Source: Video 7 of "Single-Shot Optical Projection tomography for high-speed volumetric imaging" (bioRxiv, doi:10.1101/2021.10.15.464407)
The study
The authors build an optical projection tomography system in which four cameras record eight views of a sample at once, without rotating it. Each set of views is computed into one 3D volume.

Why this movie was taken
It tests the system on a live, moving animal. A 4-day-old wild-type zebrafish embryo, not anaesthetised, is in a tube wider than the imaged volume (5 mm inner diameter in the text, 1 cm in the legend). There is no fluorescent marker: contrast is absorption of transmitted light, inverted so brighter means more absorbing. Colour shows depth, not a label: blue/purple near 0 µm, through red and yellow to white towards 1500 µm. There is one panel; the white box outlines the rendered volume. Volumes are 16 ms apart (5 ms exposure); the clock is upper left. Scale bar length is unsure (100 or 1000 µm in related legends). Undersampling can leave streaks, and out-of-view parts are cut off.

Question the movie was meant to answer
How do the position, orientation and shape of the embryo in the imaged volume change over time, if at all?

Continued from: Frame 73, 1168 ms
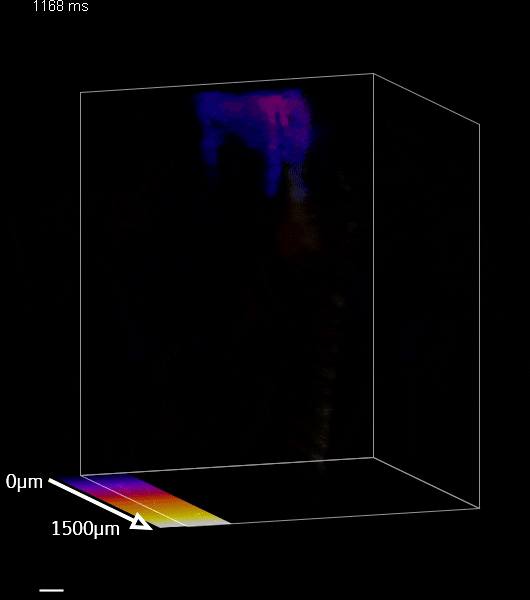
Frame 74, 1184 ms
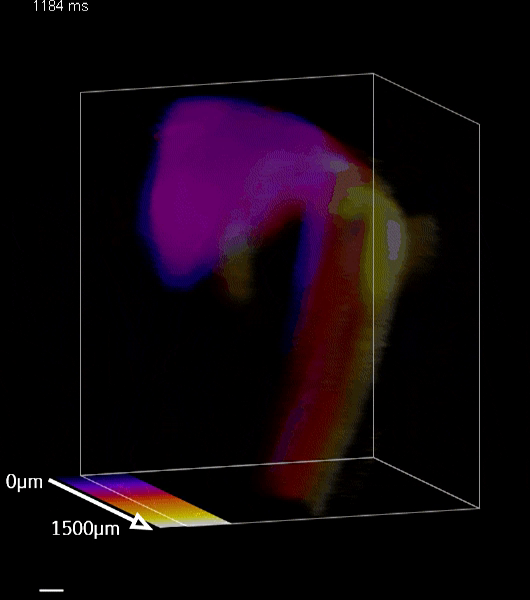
The larva swings back into the volume within 16 ms in the clearest hook-shaped bend so far, very probably because axial muscle along the inside of the curve shortens strongly while the notochord turns that shortening into curvature. A broad, rounded mass at shallow depth arches over into a long, nearly straight limb that lies deeper and is cut off at its far end. The authors' other renderings confirm the rounded mass, and one also shows the arch, running to the volume's edge, so a true body bend is more convincing than the broken loop at 432 ms. They do not show the long, dimmer limb, so how far the hook continues is less certain.

The mass is dense, blunt and ends inside the volume, whereas a tail would taper, so it is probably the head with the front of the body. If so, the limb would be trunk.

My reading at 1168 ms that muscle drive was fading needs care: the still remnant was a brief lull before another stroke, or before a new movement. Motion has blurred away the melanophore spots, so the bend's side stays uncertain. The small deep projections could be fins or reconstruction errors.

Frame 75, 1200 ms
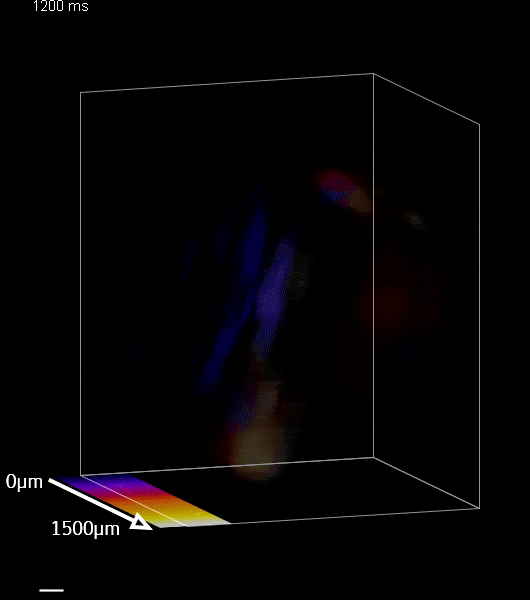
The larva has unfolded and moved most of the way across the volume's edge within 16 ms, so the hook-shaped bend was a brief stage of a very fast movement rather than a held posture. The broad, rounded mass and its arch are gone. Here only faint tissue is left: slender streaks at shallow depth, nearly parallel to the lost limb, a dim deeper patch beyond them and a small patch near the old bend. That faintness is misleading. In the authors' other renderings the same volume holds a long, dense stretch of body lying along the edge, with a pigment line beside the belly side, so the streaks are probably blurred trunk rather than artefact and the larva has not left.

In other work, larval fast starts follow this order: muscle on one side folds the body in about 11 ms, then an opposite-side contraction straightens and re-bends it over the next 10 ms, pushing the tail against the water [PMC11930232]. The hook followed by a straighter body resembles that sequence, but the unbending itself fell between volumes and the trigger remains unknown.

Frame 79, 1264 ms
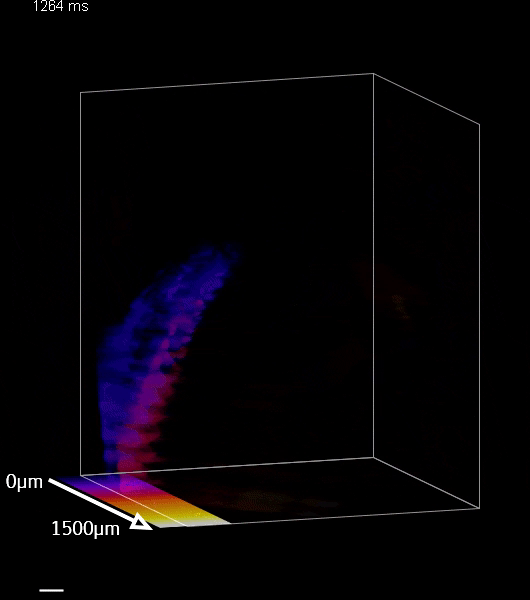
The larva surges, apparently head first, past the volume's edge, so its fourth movement runs on through more axial muscle strokes than the fold and unfolding I described. At 1216 ms slender, blurred lines at shallow depth run into broader tissue near the edge. In the authors' other rendering these are pigment rows leading along the trunk to the belly, with a fin-like projection beside it, which confirms that the streaks at 1200 ms were moving body. Lines drawn out along the body's axis also suggest lengthwise motion. By 1232 ms a broad mass, probably the belly, is cut off at the edge, and by 1248 ms it reaches slightly deeper. The dim haze beyond it comes and goes within one volume, as reconstruction streaks would.

By 1264 ms the belly has gone and a narrow, smoothly curved length of trunk follows in its place, as expected if the tail drives the animal forward out of view. Contraction along its inner side probably holds this curve, although springy recoil from a tighter bend could pass through it too. Regular beads and gaps are now visible, suggesting slower motion; they are probably melanophore rows, with streaks exaggerating the serrated edge. The narrowing end may be the tail tip, or simply trunk cut off at the shallow face.

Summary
The larva's axial muscle blocks, driven by spinal motor neurons, bend a trunk stiffened by the notochord. Bends and tail strokes against the water turn and propel it, and drag brakes it when muscle drive fades. This movie shows only body position and shape, so the muscle and nerve activity is inferred.

The larva drifted and rolled slowly with a gentle bend until 160 ms, then made four fast movements. The first (about 160–256 ms) carried it nearly out of the volume and brought it back facing a new way. The second (about 384–544 ms) swung the body round through a bend seen at 448 ms, then straightened it; the closed fold at 432 ms is unconfirmed. The third (about 704–912 ms) began with a bowed trunk and a head-first surge, then a large, tight turn by 784 ms. The fourth (from about 1104 ms) included a brief lull, a hook-shaped bend at 1184 ms, a straighter body at 1200 ms and a probable head-first surge past the volume's edge by 1264 ms, where the movie ends. During the pauses, the body mostly turned, rolled or drifted slowly.

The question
The movie answers this partly. Position and orientation clearly change: the body slopes one way at 0 ms, differently at 528 and 1104 ms, and nearly leaves the volume at 208 ms. Shape also changes, from gently bent at 0 ms to straight at 528 ms, bowed at 704 ms, hooked at 1184 ms and smoothly curved at 1264 ms. Change is stepwise: slow within pauses (256–368, 560–688, 944–1088 ms), large within 16 ms during movements. The authors' other viewpoints of the same recording identify the belly, the pigment rows and, at 720 and 784 ms, very probably the head. Bend side, exact depths and tail-beat rhythm remain unresolved, because the body is cropped, blurred and sparsely viewed. The volumes at 192 and 432 ms should not be read as anatomy.

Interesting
1. Fast movements began roughly 220–400 ms apart, separated by pauses of about 110–160 ms. At 4–5 days, episodes of hundreds of milliseconds separated by glides are normal [PMC7029186], so this could be spontaneous bout swimming or repeated responses to the tube or illumination. The pattern is fairly certain, its cause unknown. Test: record many larvae with infrared light, varying tube width and brightness.

2. The body kept turning and rolling during pauses; in the long third pause, pigment rows seen side by side merged as a roll would make them. Momentum and water flow may explain this, or incomplete balance control. The turning is fairly certain, the roll somewhat less so. Test: track both eyes and swim bladder in 3D, compare larvae with impaired vestibular function, and add drifting beads to measure flow.

3. After slowing at 1152–1168 ms, the larva formed a deep hook by 1184 ms and had unfolded by 1200 ms. This could be a fast start or a fresh stroke within the same bout; a fold then an unfolding in about 20 ms matches escapes at this age [PMC11930232]. I am moderately sure of the bend, unsure of its type. Test: image at 1 kHz with a wider volume and timed taps, with and without Mauthner-cell ablation.

